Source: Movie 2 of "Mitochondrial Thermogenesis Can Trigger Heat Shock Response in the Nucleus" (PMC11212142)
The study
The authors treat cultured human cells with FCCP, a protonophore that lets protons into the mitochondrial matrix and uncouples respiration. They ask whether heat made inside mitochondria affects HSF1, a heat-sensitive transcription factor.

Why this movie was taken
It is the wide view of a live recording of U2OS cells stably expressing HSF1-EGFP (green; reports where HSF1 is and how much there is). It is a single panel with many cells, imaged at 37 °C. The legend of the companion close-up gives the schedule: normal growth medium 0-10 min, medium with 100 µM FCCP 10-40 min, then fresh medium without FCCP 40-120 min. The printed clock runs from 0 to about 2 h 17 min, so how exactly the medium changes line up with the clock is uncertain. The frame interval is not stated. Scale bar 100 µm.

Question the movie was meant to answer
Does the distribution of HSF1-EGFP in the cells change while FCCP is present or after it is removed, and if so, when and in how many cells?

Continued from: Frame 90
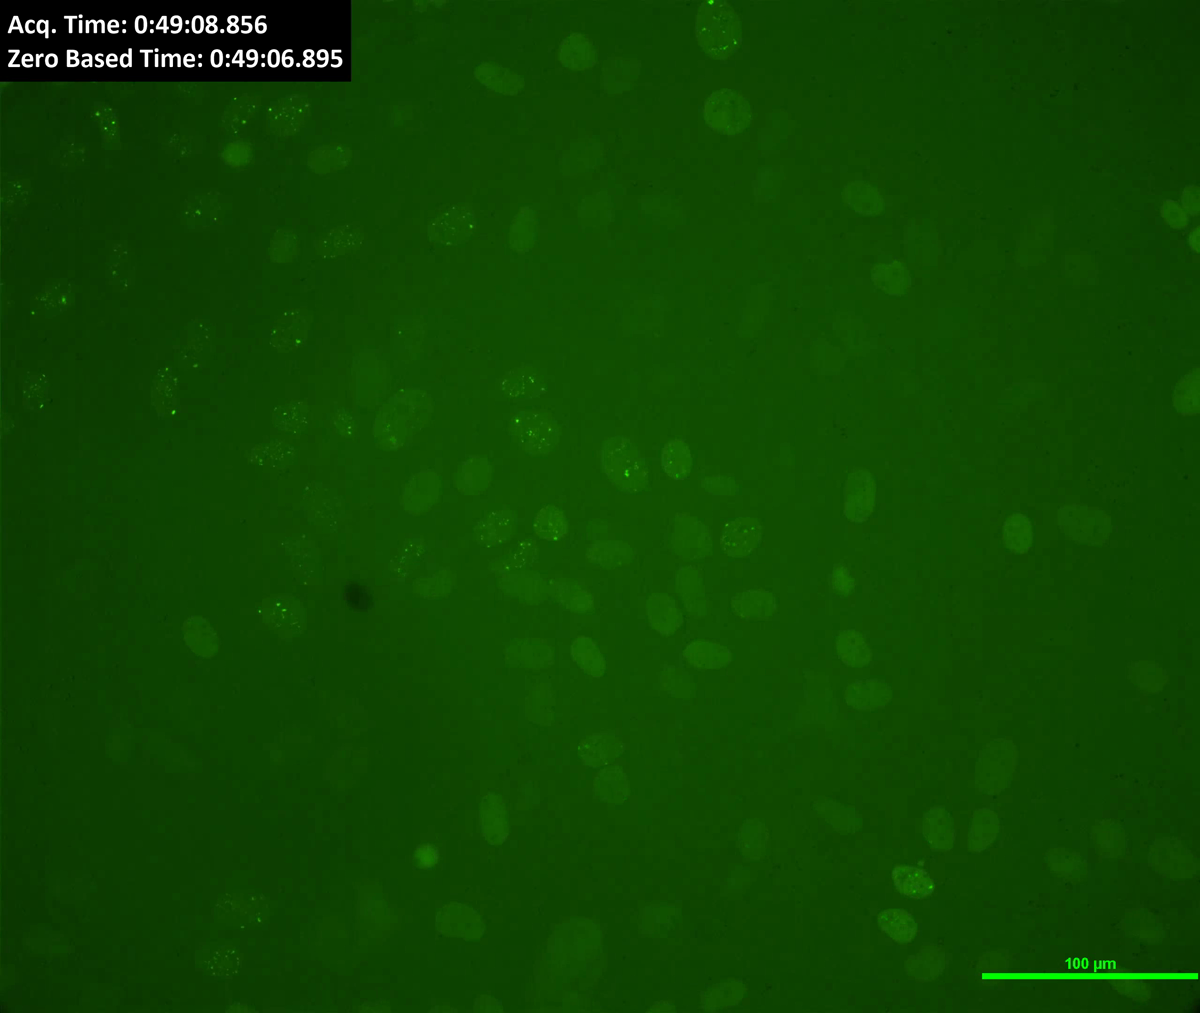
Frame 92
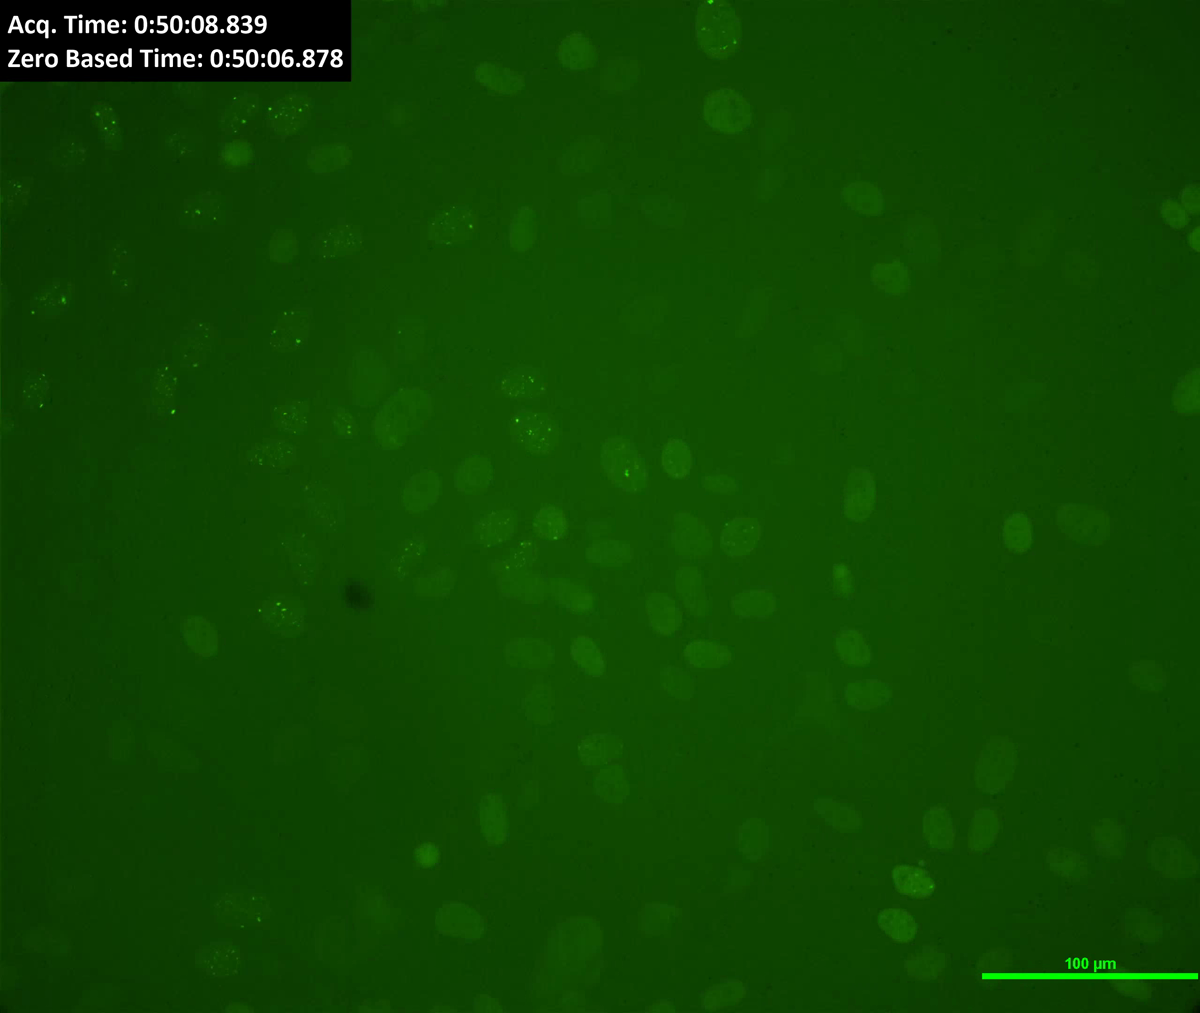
HSF1 keeps leaving its nuclear foci, and within this single minute several more cells in and around the central cluster come close to the smooth resting pattern; the share of discernible nuclei with foci falls from about a half to under two fifths. The small bright nucleus on the cluster's upper right loses most of its points, and the large pale nucleus left of the cluster loses nearly all its remaining ones. These nuclei stay in focus, and their foci do not return when the haze recovers from a brief dip.

Neighbours release at different moments: beside the small bright nucleus, a larger one loses its minor foci but keeps one dominant focus. Large foci probably hold more HSF1 and take longer to empty, although small foci would also drop below detection first.

Most upper-left cells still hold their foci. This regional lag makes slower local washout more plausible, but the mixed states of neighbours in the cluster suggest that cell-to-cell differences matter too.

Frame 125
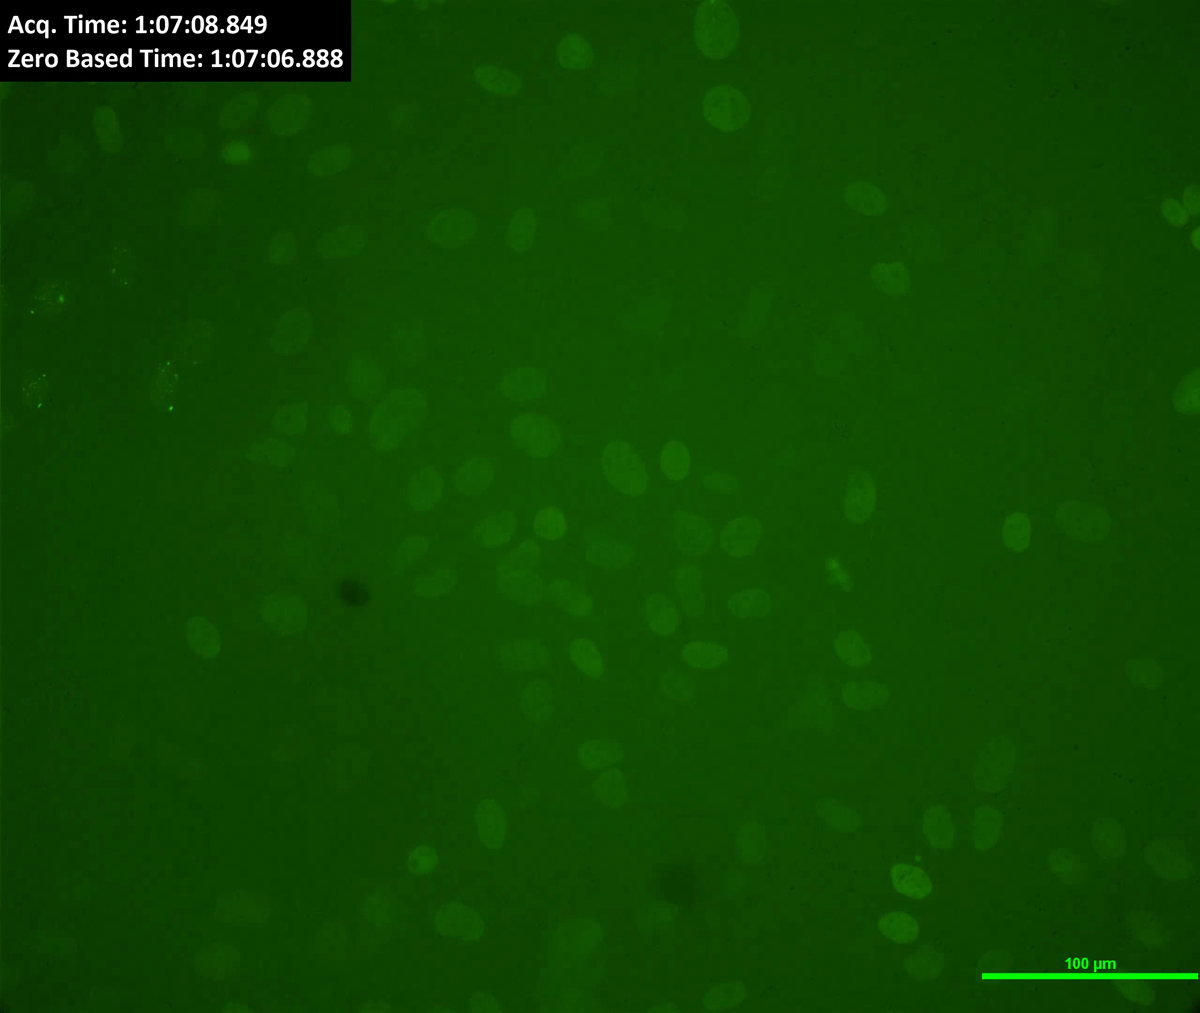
HSF1 has now left its nuclear foci almost everywhere, so its clustering is reversible within about half an hour of the probable washout. The large dominant focus in the cluster is gone by about 55 minutes, the bright-focus pair above the cluster clears by about 61, and most upper-left nuclei empty by 58-65. A late nucleus at left, next to the dark body, follows by 67. Cleared nuclei keep a smooth HSF1-EGFP signal, supporting release into the nucleoplasm over loss of the protein.

Only about four nuclei near the left edge still hold distinct foci, some at the same positions as before. Release has run later toward the left although onset followed no such gradient, so slower washout there may contribute. These cells were among the first to respond, which also fits stronger stress or weaker chaperone capacity.

A compact, focus-free nucleus at lower left, bright and round near washout, dims and regains dark nucleolar patches by about an hour, so its compaction was reversible. The body right of the cluster is the cell that condensed before FCCP: it has stayed in place without dividing for an hour and now elongates into an irregular bar, which makes normal mitosis unlikely.

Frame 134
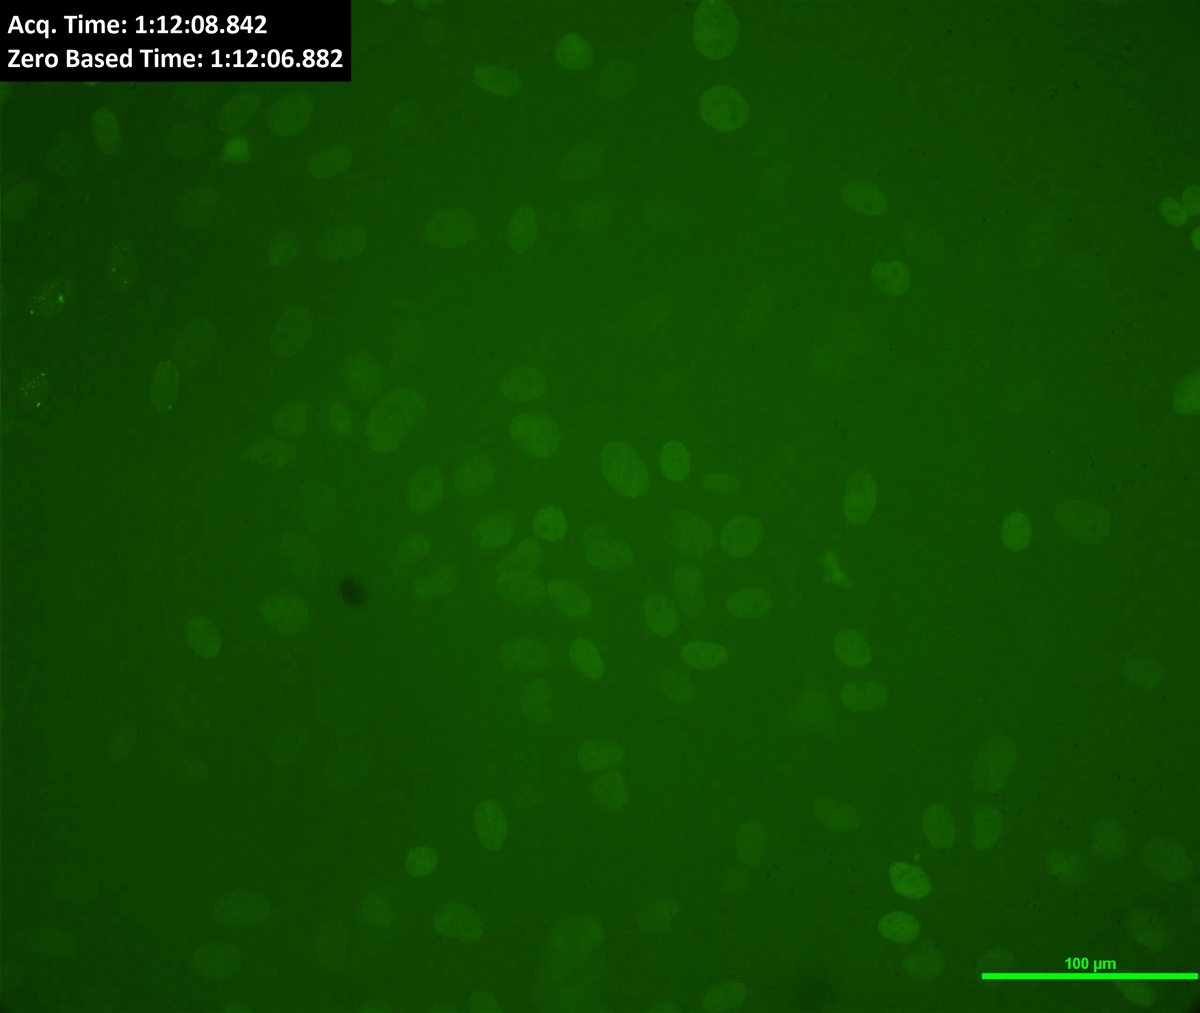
HSF1 is being released from the last clustered nuclei, so the late cells at the left edge are slow to recover rather than permanently locked in the stressed state. Of the roughly four that still held distinct foci, the one nearest the cluster loses nearly all of them by 72 minutes, keeping a faint point at its lower rim, while its nucleus fills in as a smooth oval. That filling-in again favours HSF1 dispersing into the nucleoplasm over being degraded. The uppermost of the four also dims, whereas the other two keep clear foci at similar positions. Their chaperones are probably still occupied with misfolded protein, or their ATP is recovering more slowly.

Elsewhere HSF1 stays diffuse with no renewed clustering, so the recovered state is stable over these five minutes.

The long-condensed cell right of the cluster bends from a bar into an angular, ragged shape without separating into two sets, more like an unhealthy, contracting cell than one progressing through mitosis.

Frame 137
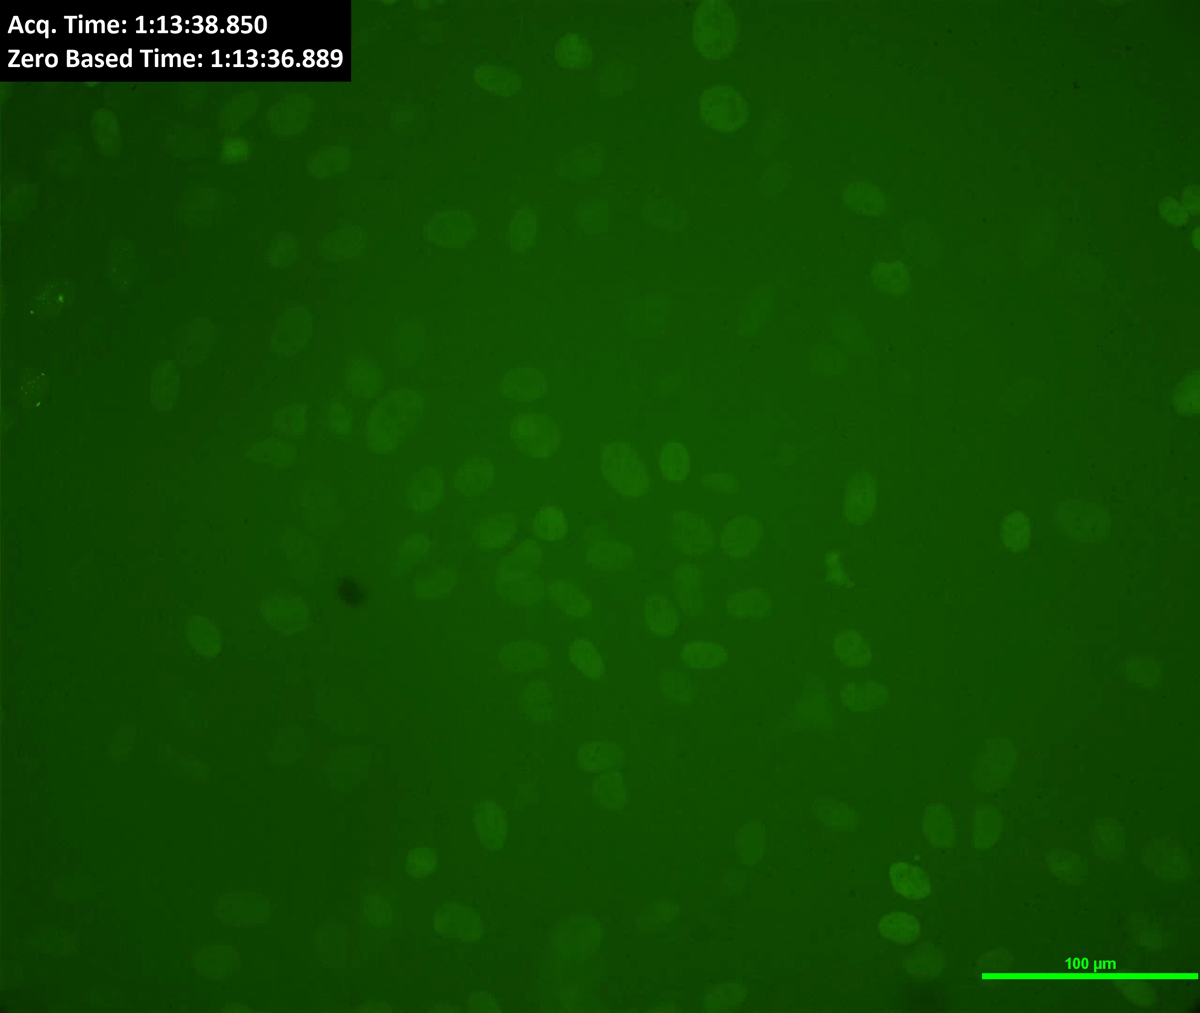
HSF1 release is nearly complete, with the slowest left-edge cells still unloading over these 90 seconds. The late nucleus nearest the cluster loses the faint point at its lower rim and now looks uniformly filled. The uppermost one fades to a dim oval with only two weak points. Once these two nuclei began to empty, they did so within several minutes, although they had held their foci for half an hour after the probable washout. Only two nuclei keep distinct foci, minor points as well as bright ones, with no clear change in number, position or brightness. These two cells may still hold more misfolded protein or have slower ATP recovery; the movie cannot tell which.

Elsewhere HSF1 stays diffuse, with no renewed clustering.

The condensed cell right of the cluster shifts slightly into a more triangular form, still in one piece, so its fate is not settled.

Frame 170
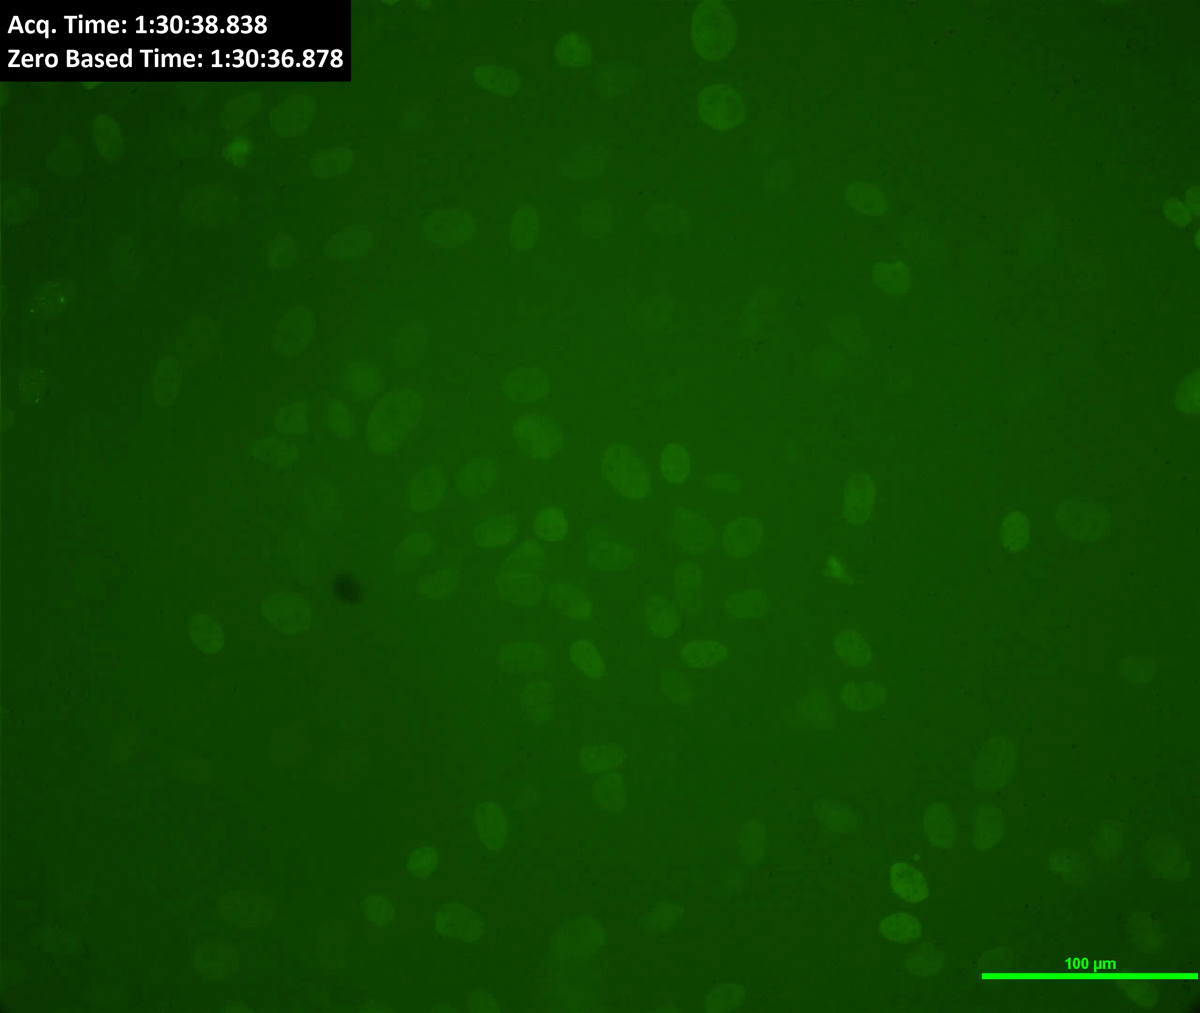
HSF1 is starting to be released from the last two clustered nuclei at the left edge, more than 50 minutes after the probable washout. Both hold their foci with little change until about 1:22, then fade together: by 1:30:38 their brightest foci have dropped to roughly half or less, slightly further in the lower nucleus, and their minor points are thinning. Foci fading in place while the nucleoplasm fills again favours dispersal over degradation. The long hold before the fall suggests that these cells needed longer to clear misfolded protein or recover ATP, rather than that HSF1 trickles off slowly throughout.

Everywhere else HSF1 stays diffuse with no second wave, so the resting state has held without renewed activation under continued imaging.

The lower-left cell that blurred at washout comes back into focus as a dim oval nucleus, so it survived. The condensed cell right of the cluster shortens into a ragged wedge but never splits over these 17 minutes; more than an hour condensed without dividing makes death more plausible than mitosis. A compact body at upper left also becomes more irregular, its cause unclear.

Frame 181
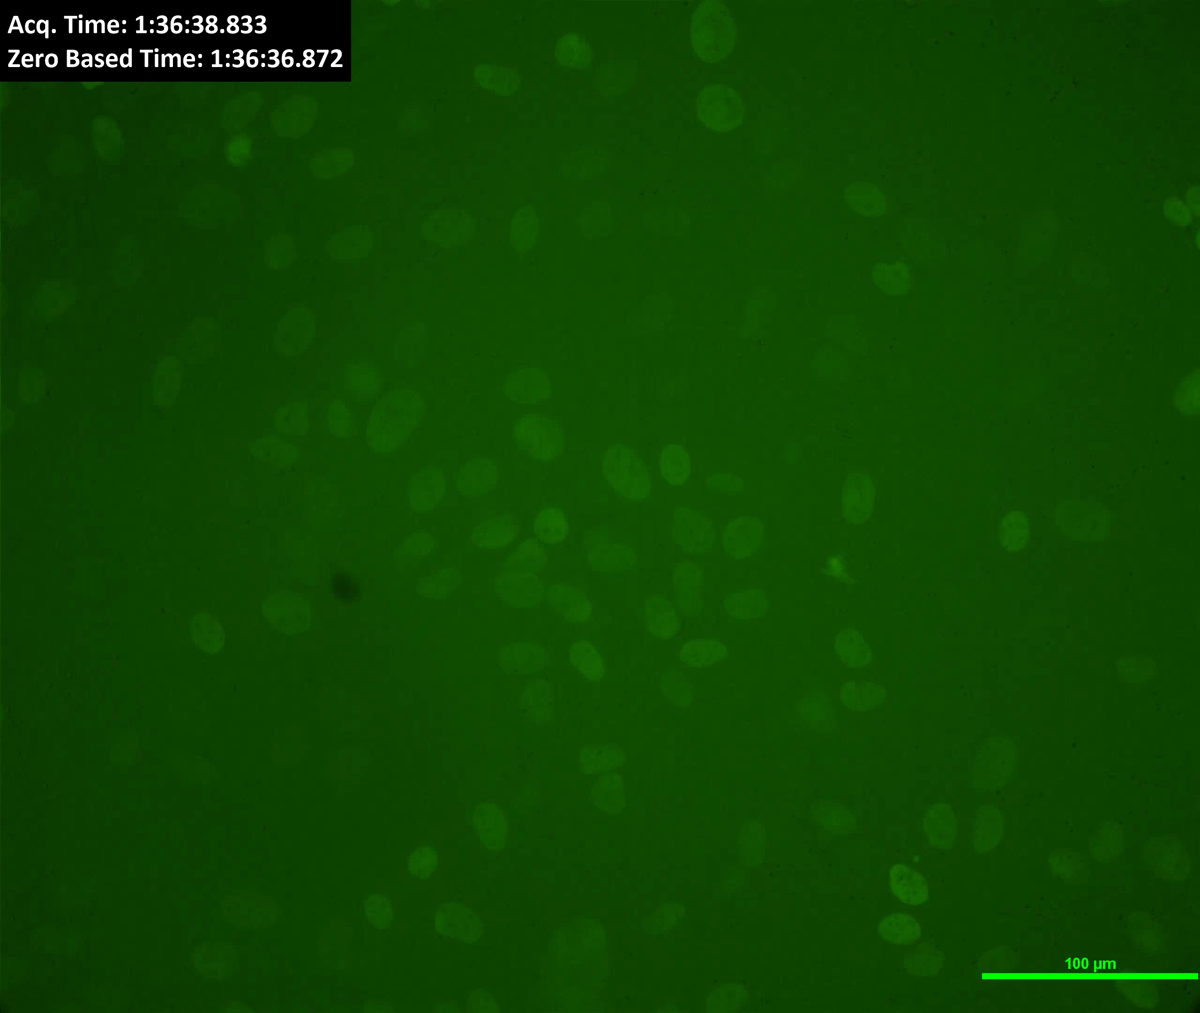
HSF1 has now left its last visible foci, completing the population's return to the resting arrangement about 55 minutes after the probable washout. The two slow nuclei at the left edge lose their remaining points together within about 3.5 minutes, by 1:34, and become dim, smooth ovals. Their nuclear signal persists, again favouring dispersal over degradation. Misfolded protein has probably fallen far enough for chaperones to restrain HSF1 again, even in the slowest cells, but the movie shows only HSF1's position. Foci too small to resolve could remain, and chaperone transcripts or proteins made during the response could outlast them.

Elsewhere HSF1 stays diffuse, with no renewed clustering.

The compact body at upper left rounds up from its irregular shape, while the one right of the cluster remains ragged and slightly branched. Neither separates into two sets, and the second has now been condensed for about an hour and a half, which favours a failing cell over a dividing one.

